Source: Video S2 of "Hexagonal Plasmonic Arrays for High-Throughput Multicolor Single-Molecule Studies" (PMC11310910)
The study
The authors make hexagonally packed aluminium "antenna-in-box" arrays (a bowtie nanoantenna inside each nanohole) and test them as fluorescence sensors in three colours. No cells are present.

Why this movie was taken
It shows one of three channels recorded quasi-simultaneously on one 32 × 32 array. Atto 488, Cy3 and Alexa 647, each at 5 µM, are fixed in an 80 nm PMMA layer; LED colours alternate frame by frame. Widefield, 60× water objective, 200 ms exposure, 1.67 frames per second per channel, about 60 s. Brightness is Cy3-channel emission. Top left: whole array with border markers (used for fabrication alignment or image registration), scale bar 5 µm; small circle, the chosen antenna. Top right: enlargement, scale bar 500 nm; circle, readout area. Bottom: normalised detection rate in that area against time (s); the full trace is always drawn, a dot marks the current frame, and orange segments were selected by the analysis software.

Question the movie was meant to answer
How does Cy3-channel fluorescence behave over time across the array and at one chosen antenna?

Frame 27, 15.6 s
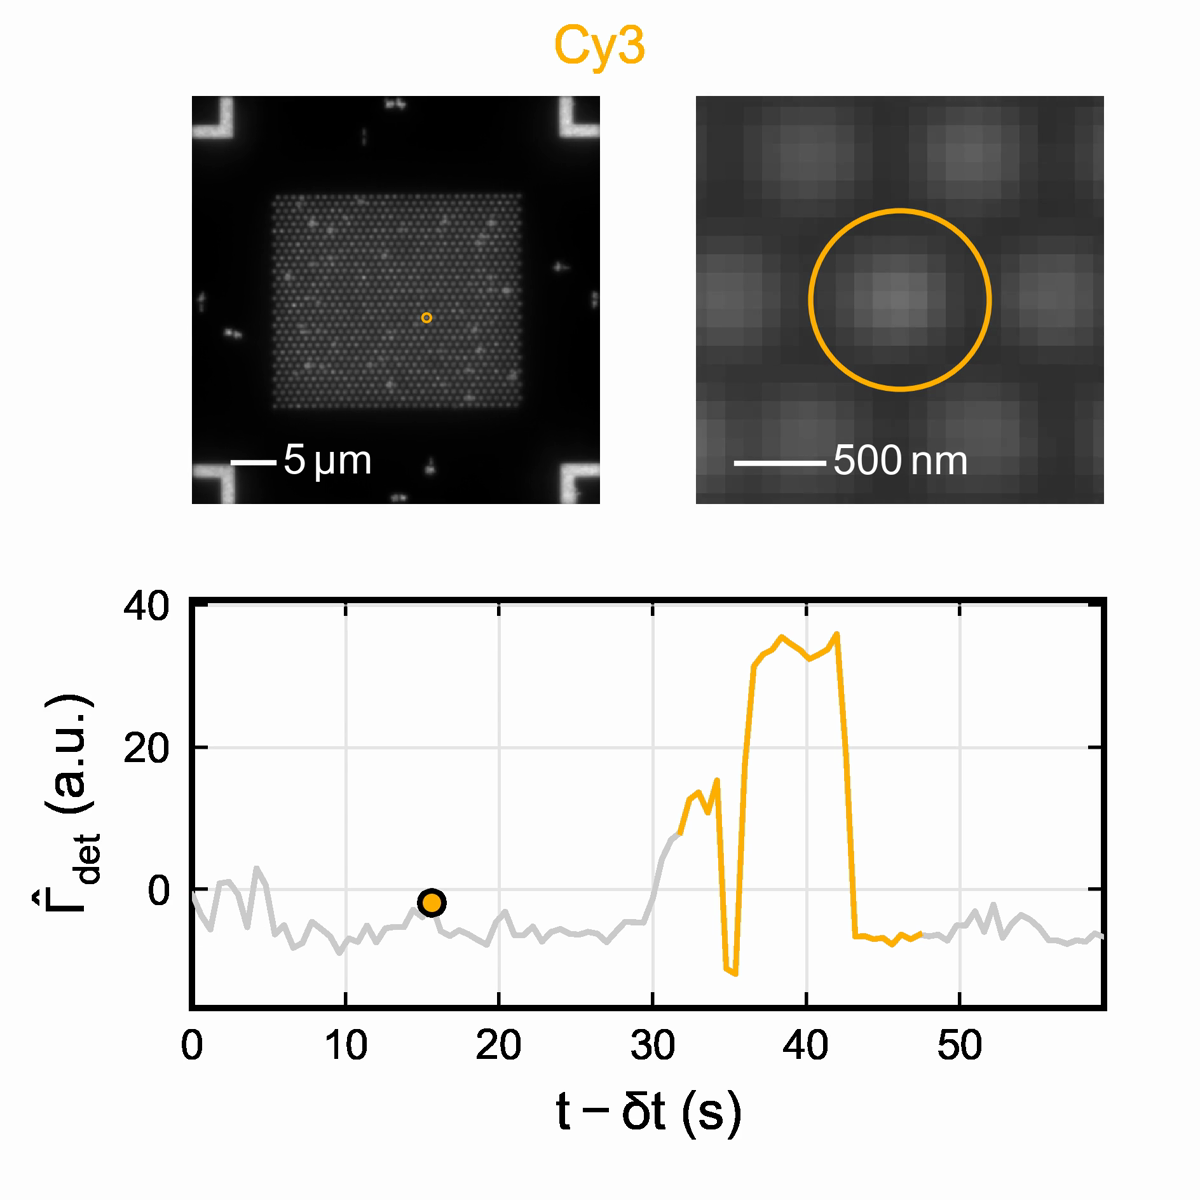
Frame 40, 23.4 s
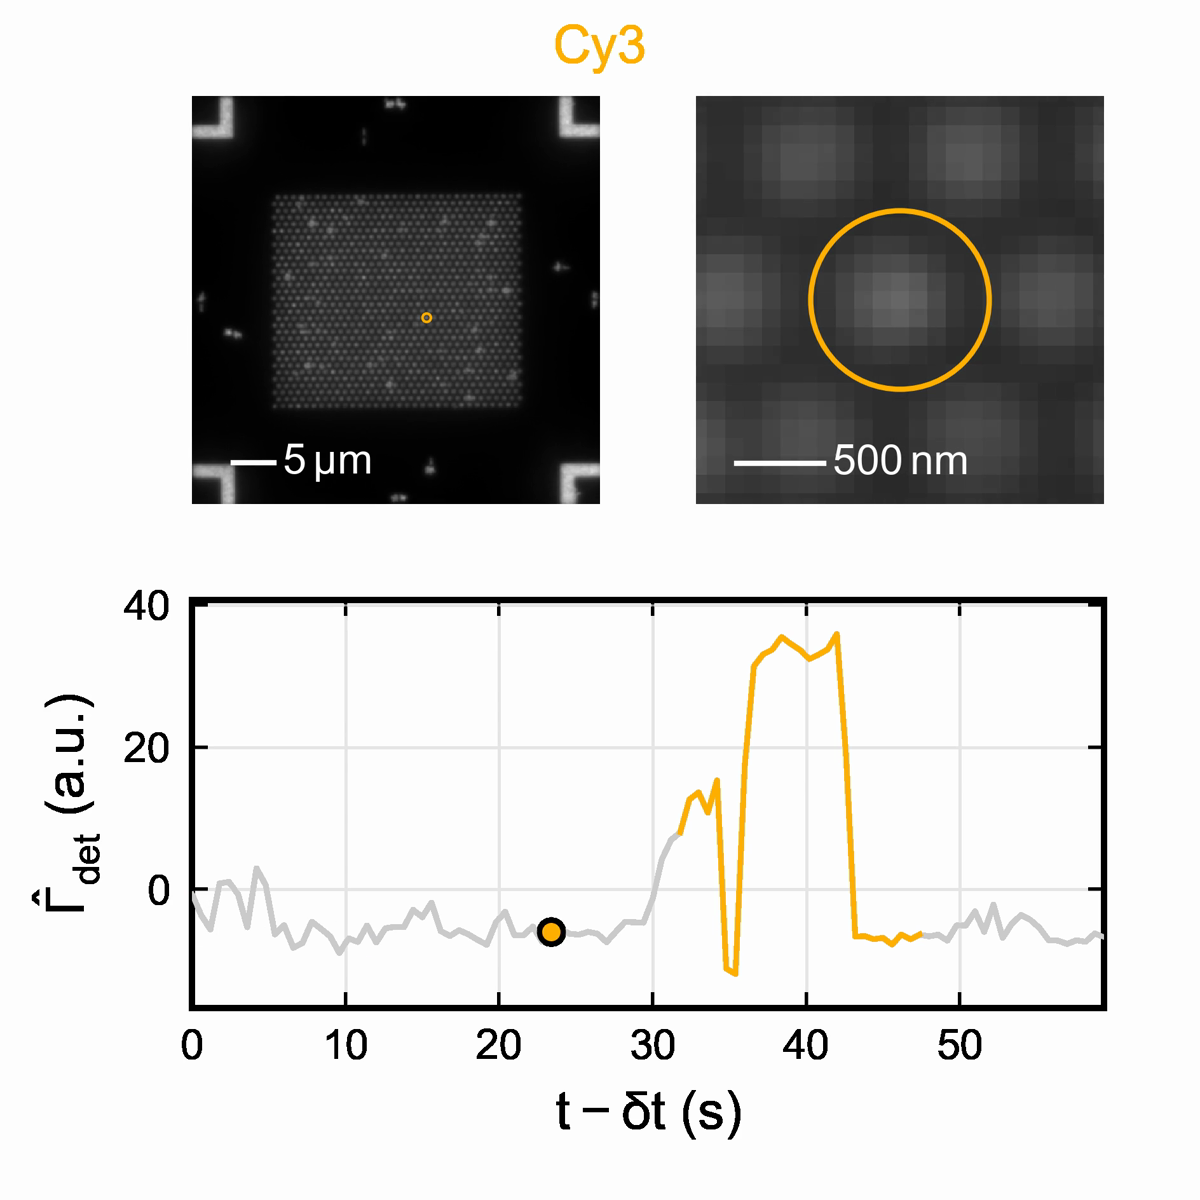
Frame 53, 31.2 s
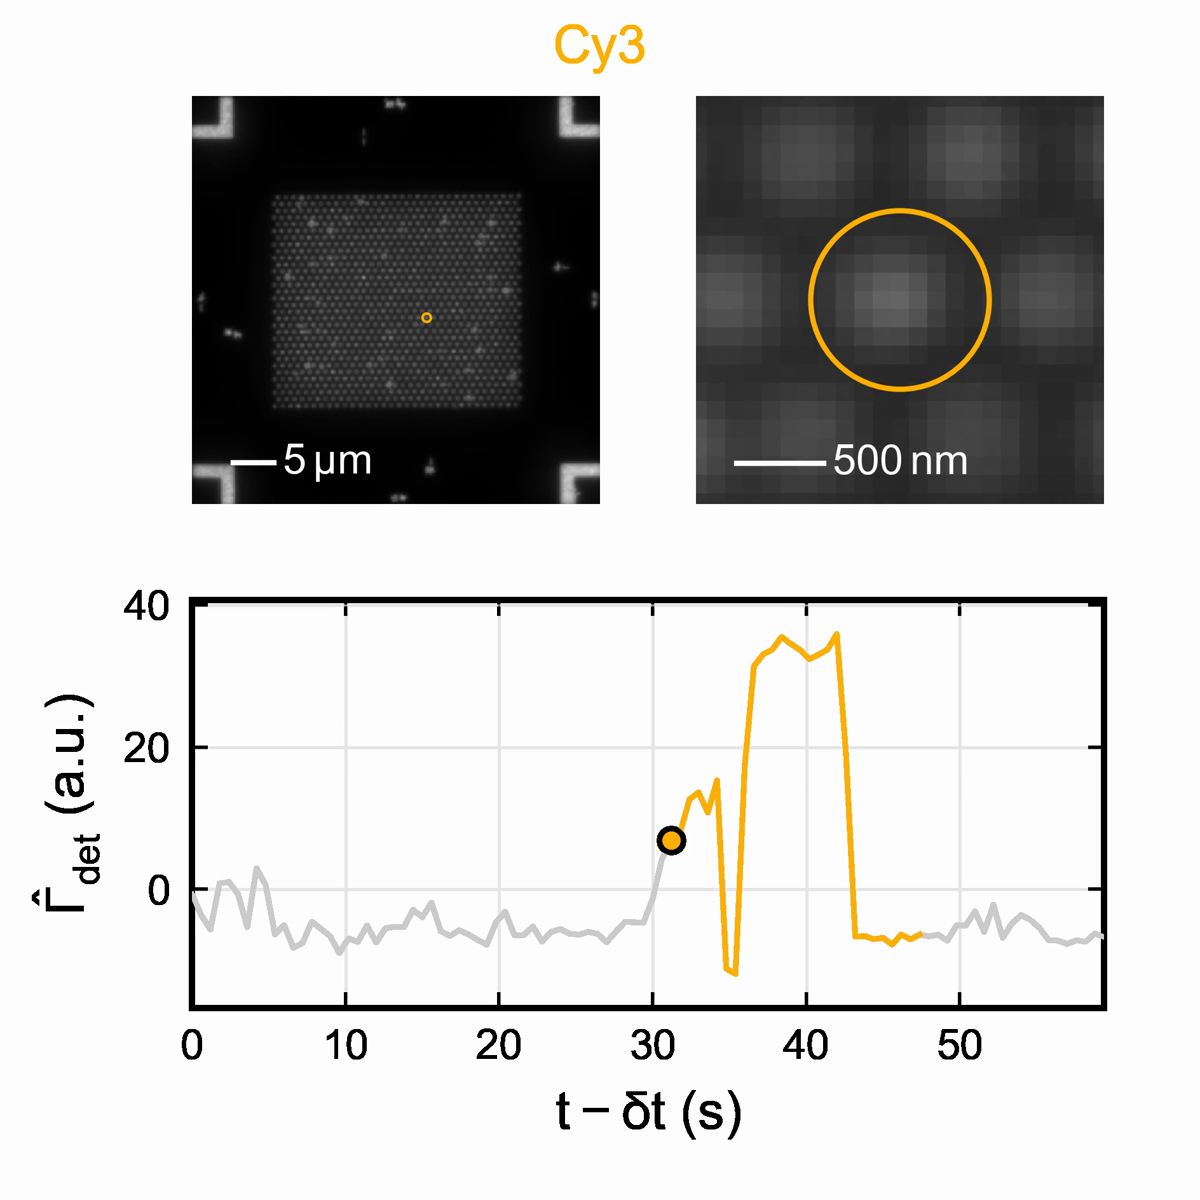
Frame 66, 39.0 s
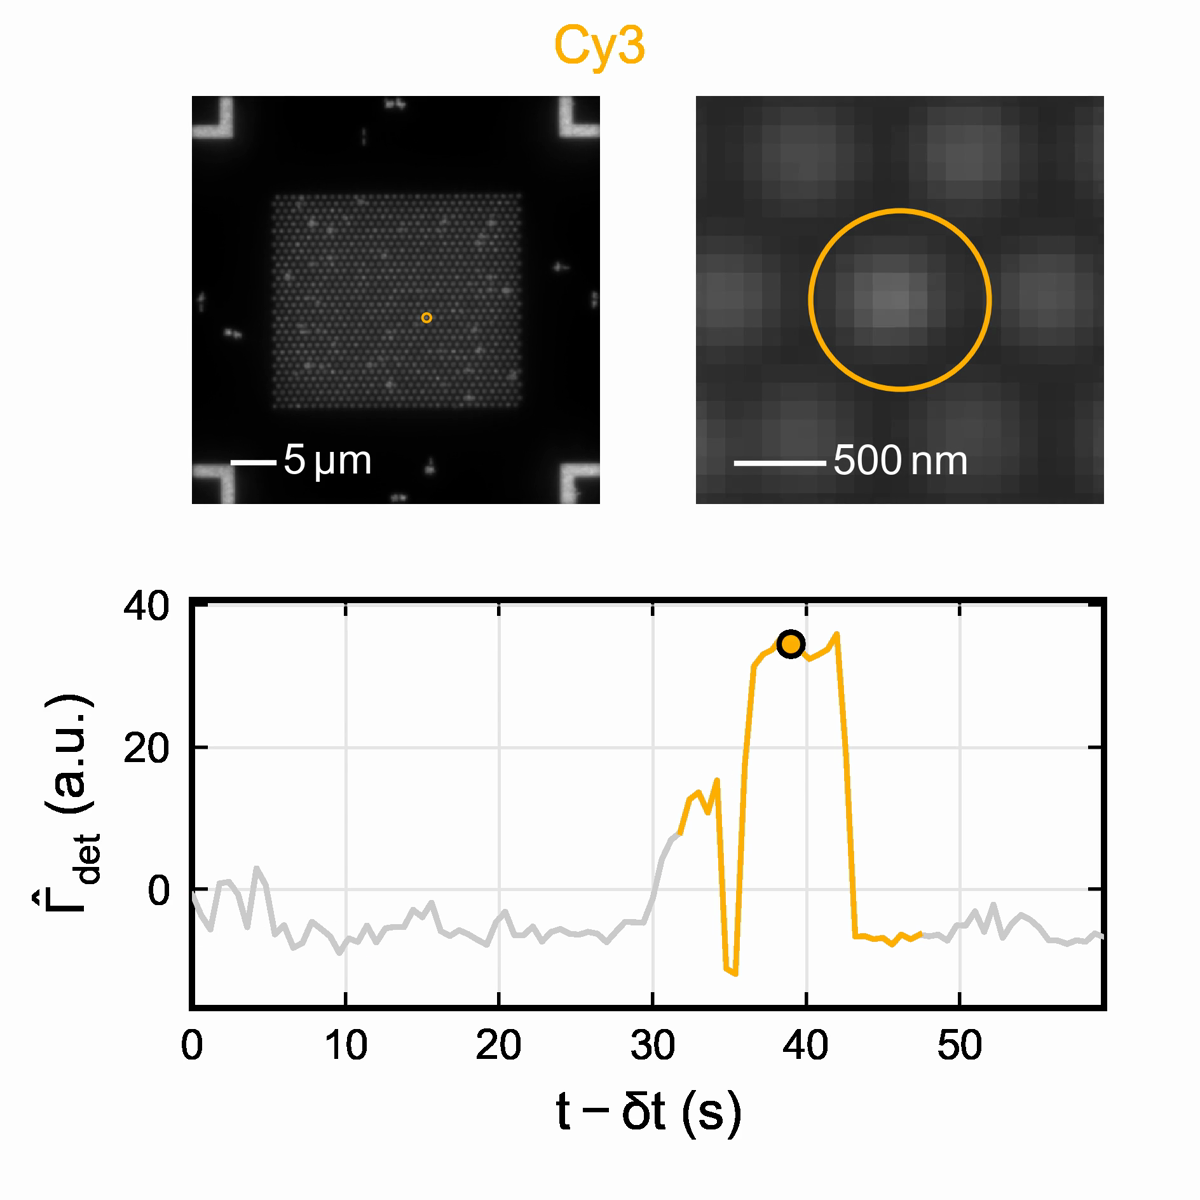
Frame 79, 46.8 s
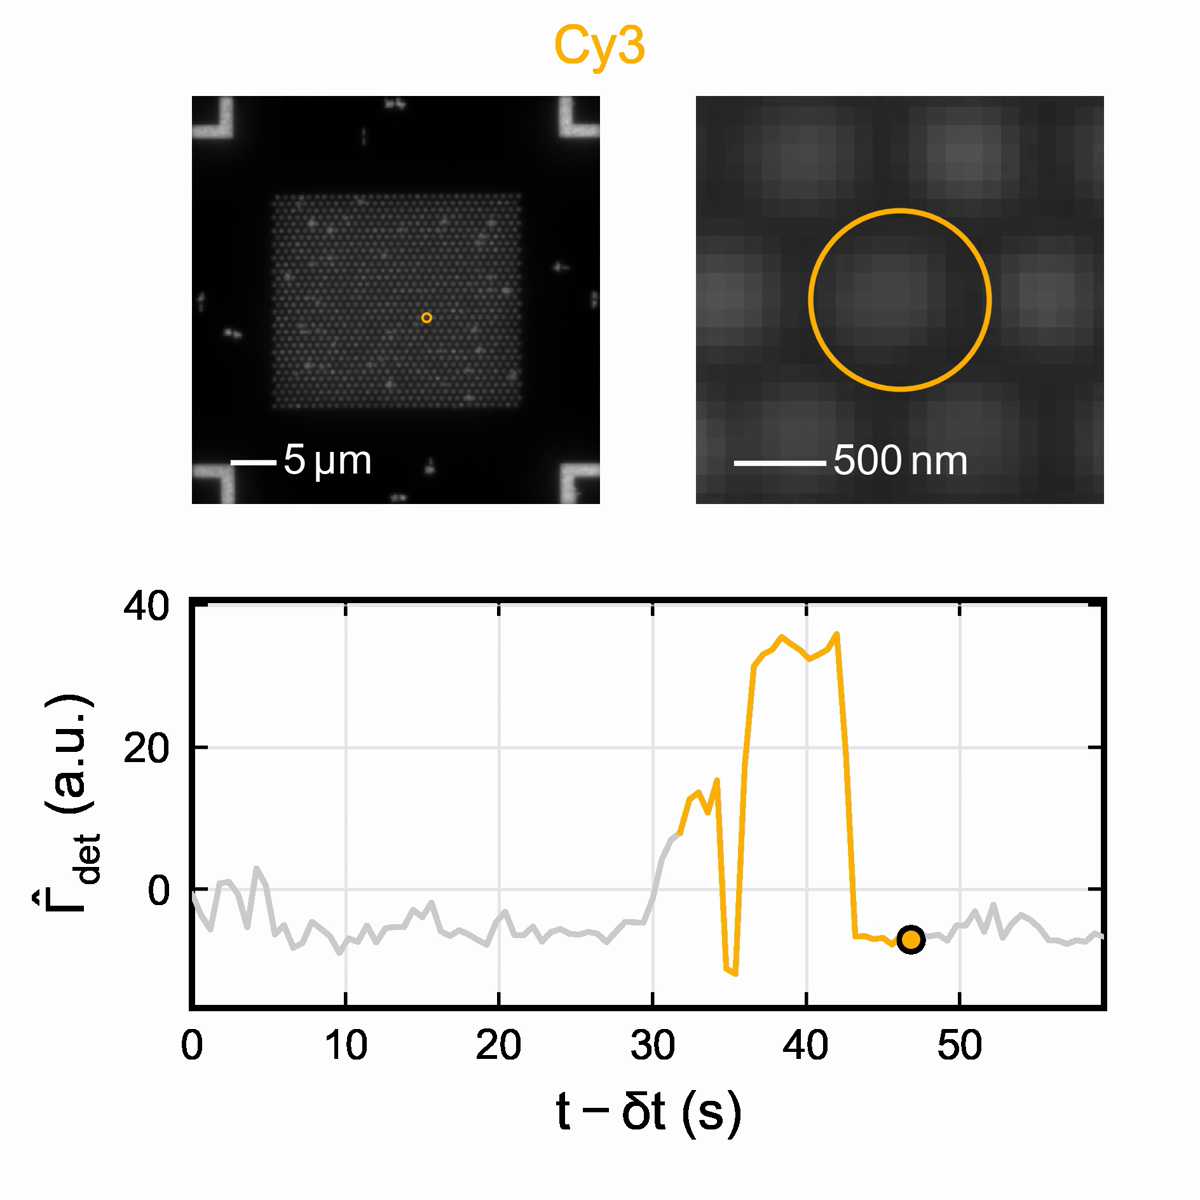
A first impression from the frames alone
The trace climbs while the antenna's light stays level, ahead of the first dark dip. Seen: the detection rate rises by about 18 units between about 28 and 33 s, while the enlarged box looks almost unchanged at 27.0, 30.0, 31.2 and 33.6 s (notes: flat to 1-2%, where about 7% was expected by 31.2 s). Inference: a background fitted to the trace itself and able to look ahead would start to fall once the dark dip at 34.8 s enters its window. That would turn a steadily emitting dye into an apparent slow switch-on. The lead of roughly 6 s would then hint at the width of the window. Read literally, the trace would suggest a gradual molecular change that the image does not support.

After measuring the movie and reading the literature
Background subtraction fakes a slow dye switch-on
At one antenna the plotted signal climbs before its dye goes briefly dark, but the recorded light is fading slightly; the climb comes from a fitted background that bends down towards the dark gap, as the paper's own supplement plots.

This is one event at one antenna, and the source paper already plots its cause. The displayed Cy3 trace seems to show a dye switching on slowly before a brief dark gap. Between 26.4-28.2 s and 32.4-33.0 s it rises 19.2 units, while brightness in the readout circle falls 2.1% and the array fades 3.8%. The same measurement resolves the later steps of 41 units up and 45 down, so a genuine 19-unit rise would not have been missed. The observation is confirmed.

The strongest evidence for the cause is the authors' own Figure S7. It shows this raw trace, a dashed baseline plunging from about 29-30 s towards the gap, and a ramp that exists only after subtraction. Figure 4b shows the raw trace without a rise. The supplement cites an adaptive penalised least-squares baseline.

My rerun of that method supports the mechanism, within limits. With one smoothness setting fitted to this trace it gives r = 0.99. Bridging the dark gap cuts the ramp from 24.6 to 3.8 units, whereas removing the final bleach leaves it at 24.6. A synthetic dye of constant brightness with the gap produces 20.6 +/- 2.8 units, and without it none. Several results count against a stronger claim. The model overshoots the real ramp. At stiffer settings the gap explains only part. The same setting matches Atto 488 (r = 0.98) but not Alexa 647 (0.67), so the authors' exact settings are not recovered. Relative to the array the box gains 3.3 units with scatter of 2.1, so a small real change remains possible.

The first reader's inference is therefore right in substance: the baseline falls ahead of the dip because the fit can see later frames. The "window width" is not supported. The cited method has no sliding window, and the lead varied from about 4 to 7 s at one setting.

Generality is hardly tested. The Alexa 647 movie has a relative, in which raw falls while the display rises, under a different baseline shape; Atto 488 has none. Among 939 other boxes I found two dips; the fit added a rise in both, but raw was not rising in only one, and the search missed the chosen antenna itself.

The molecular story, a dye already on, one blink, then bleaching, is inferred. The sensitivity of this method to its settings is known from Raman work (PMC12367207). What remains is a correct caution about reading one trace, of low interest and not new.

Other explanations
1. Real gradual brightening as main cause: needs about +5.6% raw; measured -2.1%, and the published raw trace does not rise. Under 2%. 2. Small real gain inside the ramp (+0.8 to +3.3 of 19 units; 3.4-5.0 units remain in the model with the dip bridged at lambda 10-30): within about 1.6 frame standard deviations; about 20% that some is real. 3. Final bleach rather than the dip pulls the baseline down: rejected at lambda 10-100 (removing the bleach leaves the ramp), but it contributes at 300-1000; about 10% for a material share. 4. Illumination, focus or registration: array and surroundings fade smoothly; under 1%. 5. Display scaling hiding a rise: under 1%, because the published raw trace also lacks one. 6. Fixed sliding-window baseline: about 2%, because the SI cites airPLS.

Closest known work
Nearest: PMC11310910 (source; passages and figures opened) plots this very trace and its dipping baseline; only the explicit remark that the ramp is artificial is missing. PMC12367207 (opened in passages): airPLS with default settings gives piecewise-linear baselines and large errors at broad peaks; same method, but Raman/SERS spectra, not blinking in time. PMC10173688 (opened in passages): cites the same baseline paper in earlier antenna work before detecting steps; no such ramp mentioned in passages read. PMC11957252 (search listing only): artefact correction in fibre photometry. What is left as new: only the quantification here.

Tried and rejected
First-difference airPLS over lambda 1-10,000 fitted less well (best r 0.945). Large second-difference lambda starts the ramp too early. Lambda 28 carried over to the other movies worked for Atto 488 and failed for Alexa 647. Array census: 939 boxes in the small overview, 2 qualifying dips, and the chosen antenna was not among them, so the search has low power and its scarcity of hits means little. The 'lead equals window width' idea was rejected. A wider bias on step sizes was not pursued: here the two steps differ by about 4 units in opposite directions between raw and displayed.

